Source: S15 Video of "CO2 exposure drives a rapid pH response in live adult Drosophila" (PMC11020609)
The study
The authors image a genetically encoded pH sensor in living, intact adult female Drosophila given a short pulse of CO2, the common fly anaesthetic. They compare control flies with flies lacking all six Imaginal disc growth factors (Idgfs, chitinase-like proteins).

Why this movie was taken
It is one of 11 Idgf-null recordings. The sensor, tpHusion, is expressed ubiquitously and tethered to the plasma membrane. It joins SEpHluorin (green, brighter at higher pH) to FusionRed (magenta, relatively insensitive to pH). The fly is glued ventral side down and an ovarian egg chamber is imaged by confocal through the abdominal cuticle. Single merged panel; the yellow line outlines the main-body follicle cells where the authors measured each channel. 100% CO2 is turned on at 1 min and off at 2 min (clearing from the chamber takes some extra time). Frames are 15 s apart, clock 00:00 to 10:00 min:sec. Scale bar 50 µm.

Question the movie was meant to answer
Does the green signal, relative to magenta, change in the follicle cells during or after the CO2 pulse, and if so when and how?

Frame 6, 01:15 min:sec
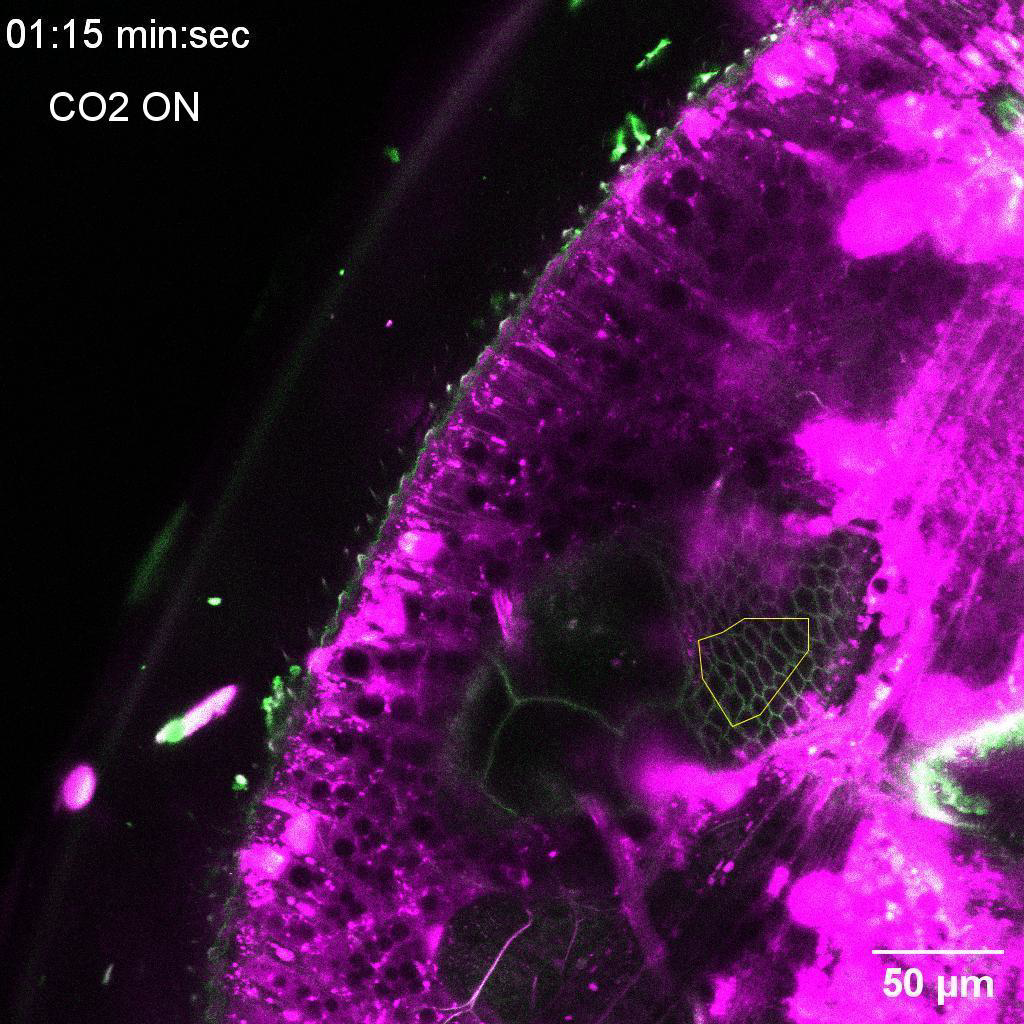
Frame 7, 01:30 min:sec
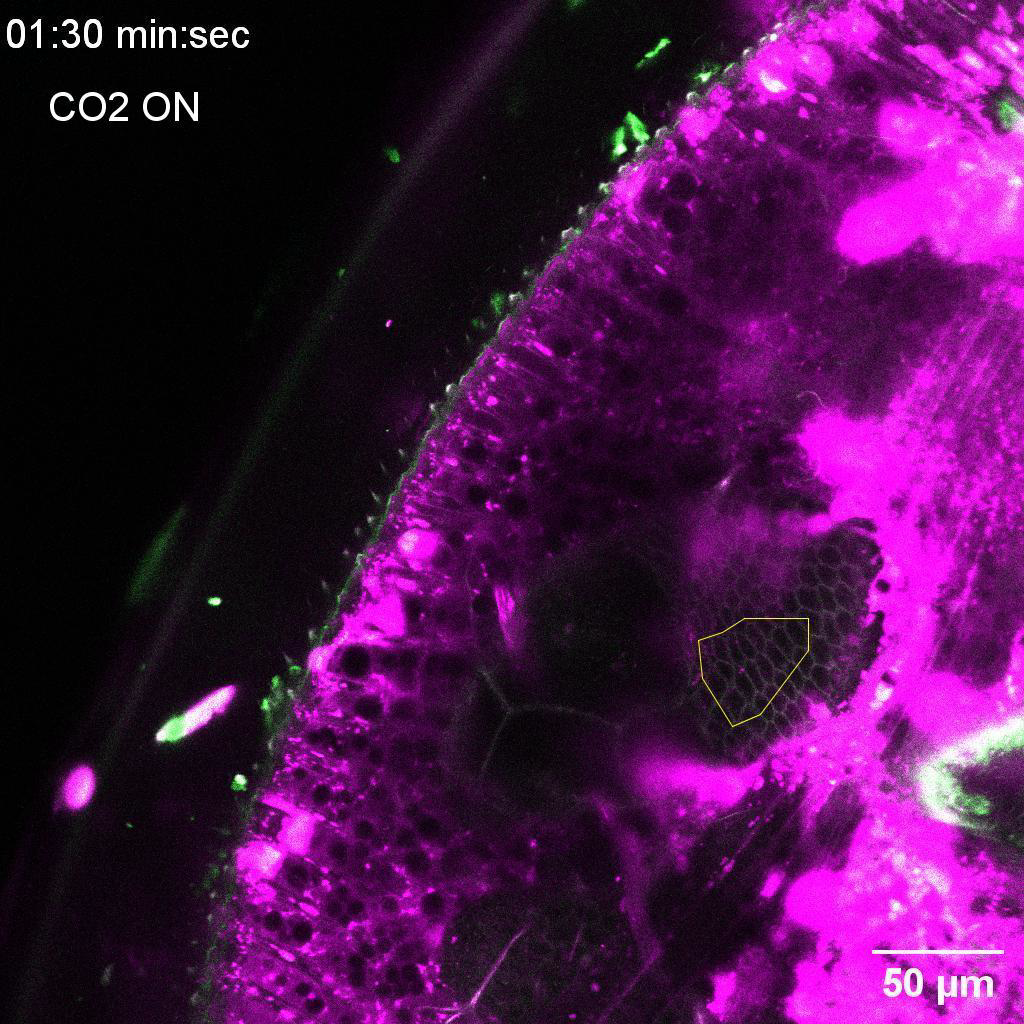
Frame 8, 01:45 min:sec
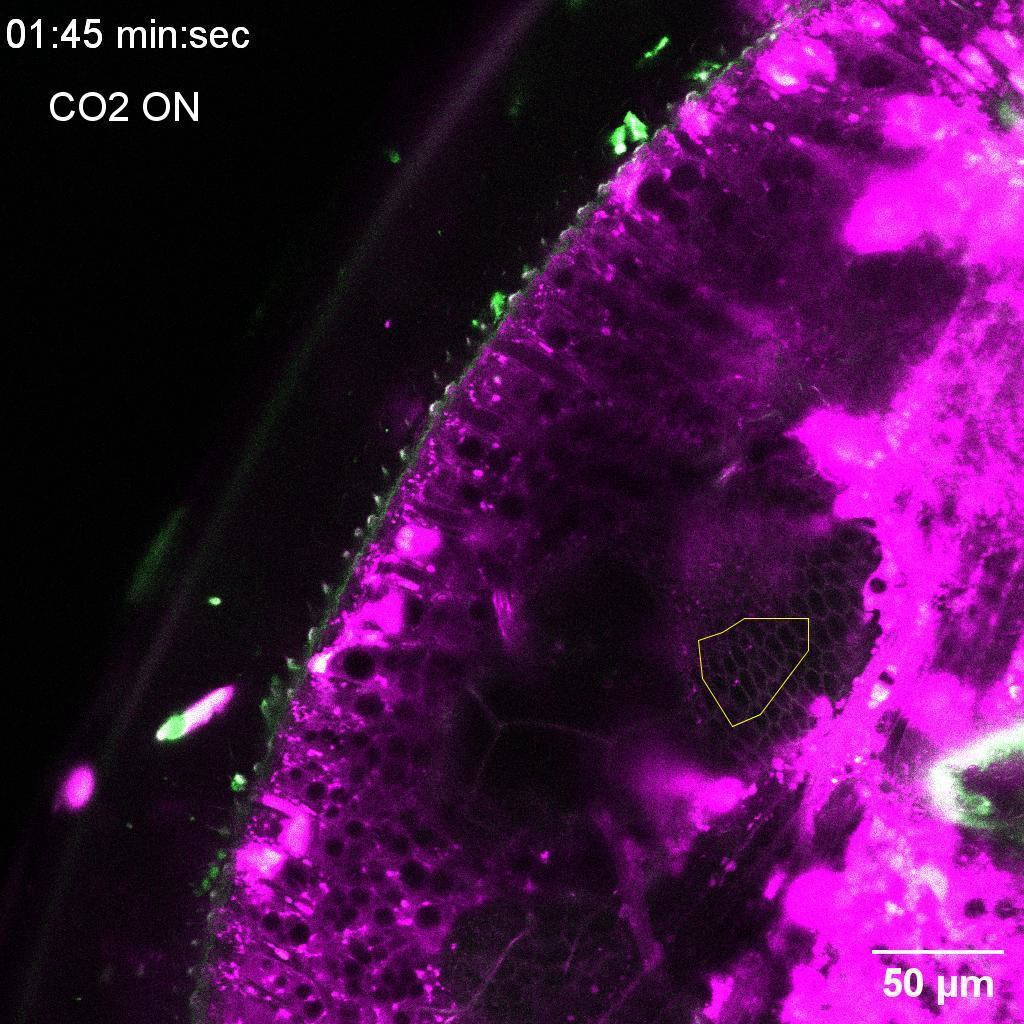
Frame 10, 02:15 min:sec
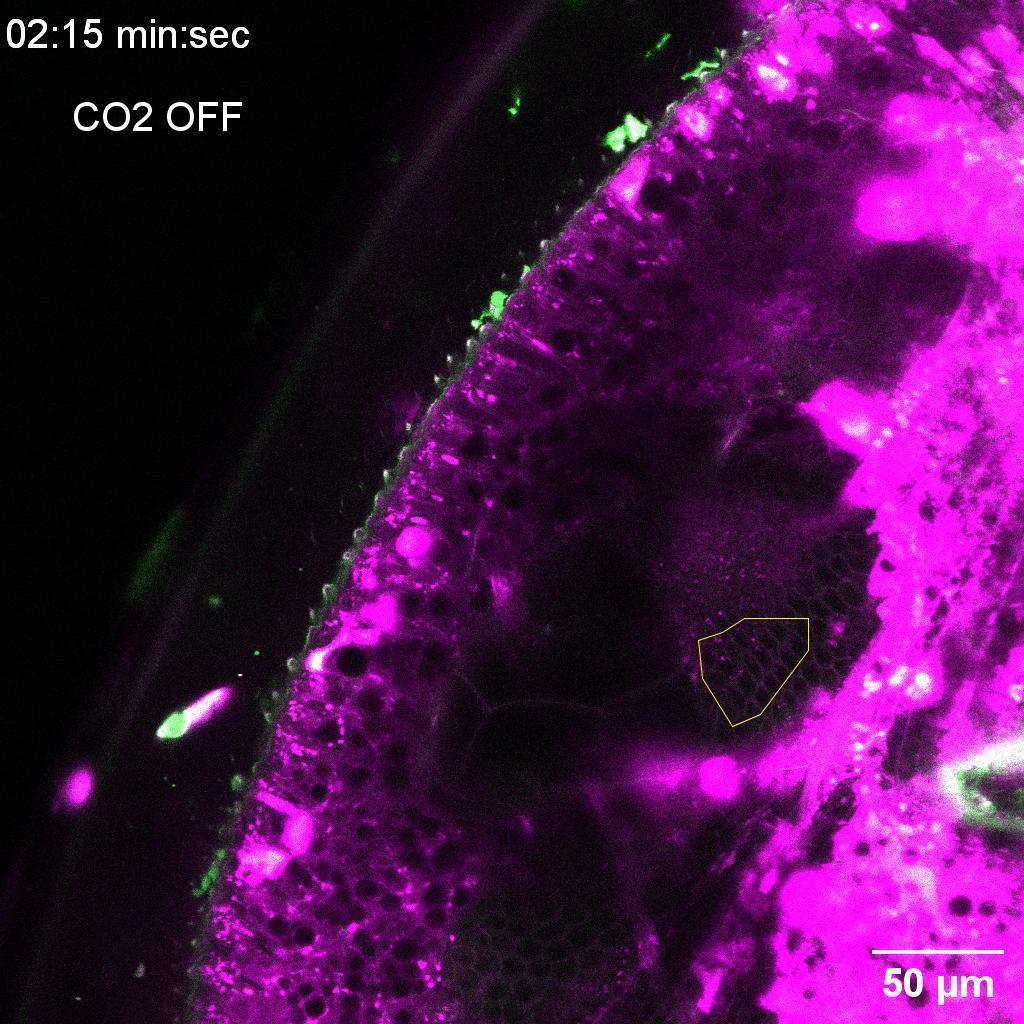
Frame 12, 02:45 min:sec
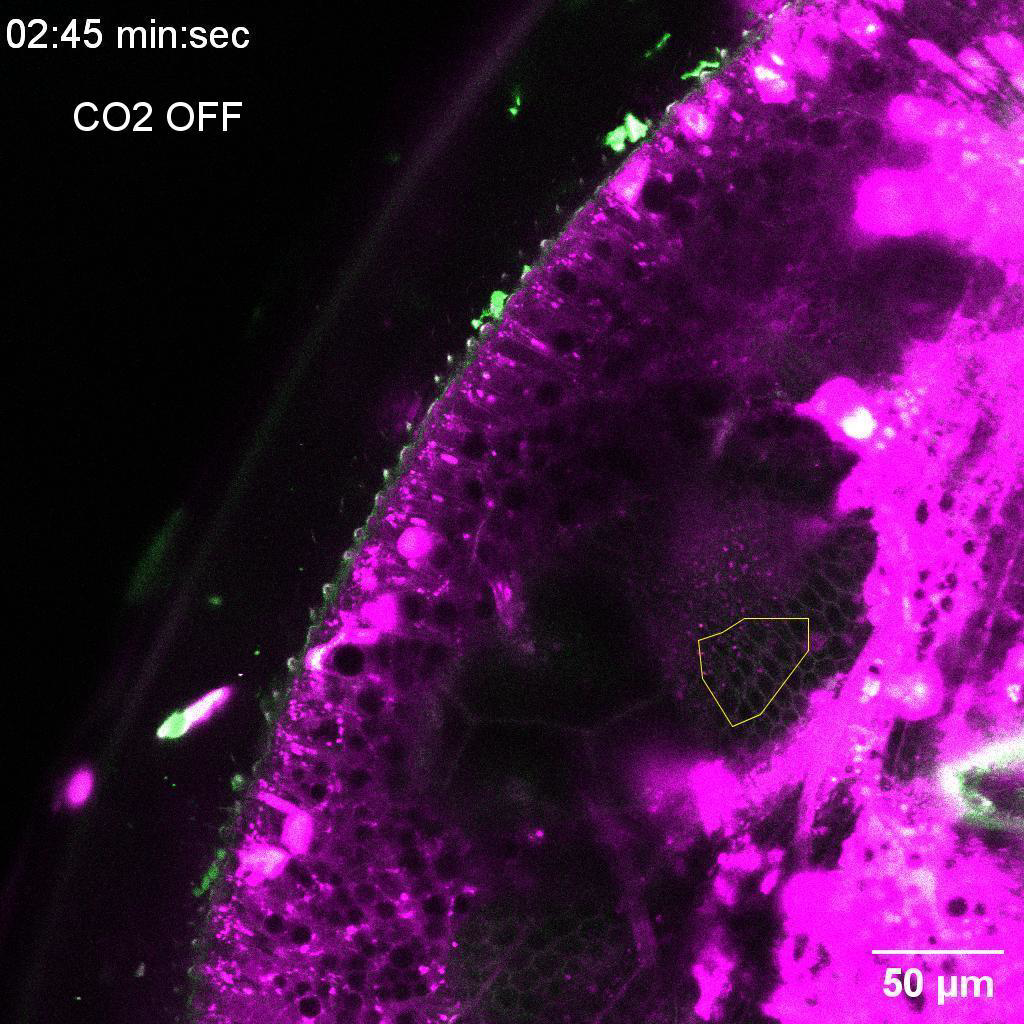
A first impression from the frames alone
Acid load is shallower and cleared sooner than in the two control recordings. In this movie the SEpHluorin/FusionRed ratio falls to about 40% of its start by 01:45, is half recovered by about 03:15, regains baseline by about 04:15 and is level by about 05:30. My earlier comparison put controls S1 and S3 at about 20% and 33% at their floor, with half recovery near 04:00 and 05:15 and baseline only after 07:00; a second null (S2) was also fast. Inference: losing secreted chitinase-like proteins may speed CO2 loss (for example by changing tracheal or cuticular permeability or ventilation) or raise buffering or acid extrusion. A shallower fall and quicker recovery would together fit less CO2 reaching, or staying in, the tissue. Cautions: four flies, gas clearance and spiracle access may differ, and extra FusionRed-channel background in nulls could compress the ratio.

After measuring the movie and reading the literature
Idgf-null ovary pH recovers faster after CO2
In this mutant fly the ovary cells regain their starting pH signal about two minutes after CO2 is turned off, sooner than in all three control flies I measured, but they do not become clearly less acidic; the source paper already reports both points.

The tests needed to assign a cause (chamber CO2, rescue, matched backgrounds, cultured ovaries) could not be run, so what follows concerns kinetics only.

A CO2 pulse acidifies the fly's tissues and dims the green half of the sensor; the green returns when the gas is removed. The first reader proposed that in this Idgf-null fly the acid load is both shallower and cleared sooner. I re-measured the outlined follicle cells here and in five other movies: three controls (S1, S3, S7) and two nulls (S2, S18).

The description of S15 is accurate: floor 0.39 at 02:00, half recovery at 3:13, baseline at 4:04. It regains the ratio baseline before 3 of 3 controls but is half recovered before only 2 of 3, because control S7 is as fast (3:08). Of the other nulls, 1 of 2 (S2) is as fast; S18 is not. The return-to-1.0 endpoint is also fragile: choosing frame 5 rather than 4 as reference moves S1 from 6.5 to 2.4 min and S18 from 4.2 to 1.9, though S15 stays near 2.1.

Raw floors were higher in 3 of 3 nulls than in 3 of 3 controls, which favours 'shallower'. But FusionRed falls to 0.73 of its start in S15, compressing the ratio. Membrane minus interior puts the S15 floor at 0.24 and green alone at 0.29, both inside the control range. Germline green falls equally, to 0.19-0.23, in all four flies where it can be measured. I see no firm sign that less CO2 reached the tissue.

The source paper already reports the result: nearly identical falls, then recovery in 3.2 min for nulls and 4.7 min for controls, p = 0.0029, 11 flies each, with overlapping floors in Fig 2C'. My 8-bit values are not identical to theirs: S1 and S3 take longer here than any control dot in Fig 2D.

The cause remains open. The authors mention ion transport. Faster gas washout is possible because Idgfs shape airway and cuticle linings, and germline green recovers sooner in two nulls than in two controls; but S7 and S18, which break the genotype pattern, could not be tested this way. Backgrounds differed, the valve was worked by hand, and imaging settings varied, with 3 of 11 nulls scanned at lower resolution.

Verdict: the timing is real and already published; the depth difference is not supported; the mechanism is undetermined.

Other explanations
Rivals 2-4 are competing causes of the group recovery difference; the weights are my judgement.

1. Less CO2 reaching the tissue in nulls (about 5%). For: raw floors higher in 3 of 3 nulls. Against: germline floors equal in 4 of 4 testable flies; green-only and background-handled floors overlap; fall times overlap.

2. Faster whole-body CO2 washout through altered cuticle, trachea or ventilation (about 25%). For: germline green is half recovered at 3:47 and 3:33 in nulls S15 and S2, against 4:30 and 4:17 in controls S1 and S3; Idgfs affect airway and cuticle integrity in embryos and larvae. Against: no gas measured; the two flies that break the genotype pattern, S7 and S18, show no germline I could measure cleanly, so this comparison omits the counterexamples.

3. Stronger acid extrusion or buffering (about 25%). It fits an equal fall with faster recovery and is where the authors look. Untested.

4. Genetic background, chamber clearance, glue or imaging settings (about 40%). For: controls are y w, nulls w1118 with several alleles; no rescue; hand-worked valve; gain, laser and pinhole set per fly; 3 of 11 nulls and 0 of 11 controls scanned at 512 pixels. Against: the difference is in the mean of 11 flies each.

5. FusionRed loss makes 'return to 1.0' early (contributes). Late FusionRed is 0.85 of start in S15, but also 0.77 in control S7 and 1.04 in fast null S2, so it does not explain the difference. Green-only tau overlaps: controls 3.3, 3.9, 1.4; nulls 1.1, 0.8, 3.3 min.

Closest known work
PMC11020609 (source, opened): same flies and same recovery result; reports an equal fall. Nothing in the recovery result is left as new.

PMC7414880 (opened, passages): tracheal knockdown shows idgf1, idgf3 and idgf6 are needed for airway integrity in embryos and larvae; in the passages read, no adult CO2 or pH measurement.

PMC4738247 (opened, passages): Idgfs and chitinases are needed for the cuticle barrier; no gas exchange or pH in the passages read.

PMC7341674 (opened, passages): pHluorin-Moesin reports follicle-cell pH under ion-transport inhibitors; no Idgf result in the passages read.

PMC7534437 and PMC7544146 (listing only): Idgf in dorsal appendage tubes and silkworm cuticle.

The authors' earlier Idgf-null CO2 study (Sustar et al., Genetics 2023, named) did not come up in search and was not opened.

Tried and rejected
A genuinely shallower acid load: the raw ratio supports it in 3 of 3 nulls, but it weakens or disappears with membrane-minus-interior subtraction, green alone and germline floors.

Repeated frames: none in six movies. Saturation: none in the S15 region.

Movement as a sign of ventilation: it drops after CO2 in S1, S3, S7, S2 and S18, but S15 shows no usable pattern because its signal is dominated by static fat and cuticle.

Subtracting a constant 5 grey levels left half times essentially unchanged but lowered floors to 0.13, 0.21, 0.27 (controls) and 0.31, 0.17, 0.22 (nulls), so floor depth depends on offset.

Limits: the S2 region was placed by hand (white outline). S15 frame 30 is an outlier where tissue and outline moved. Germline boxes were fixed while tissue moved, and S7 and S18 offered no clean germline.

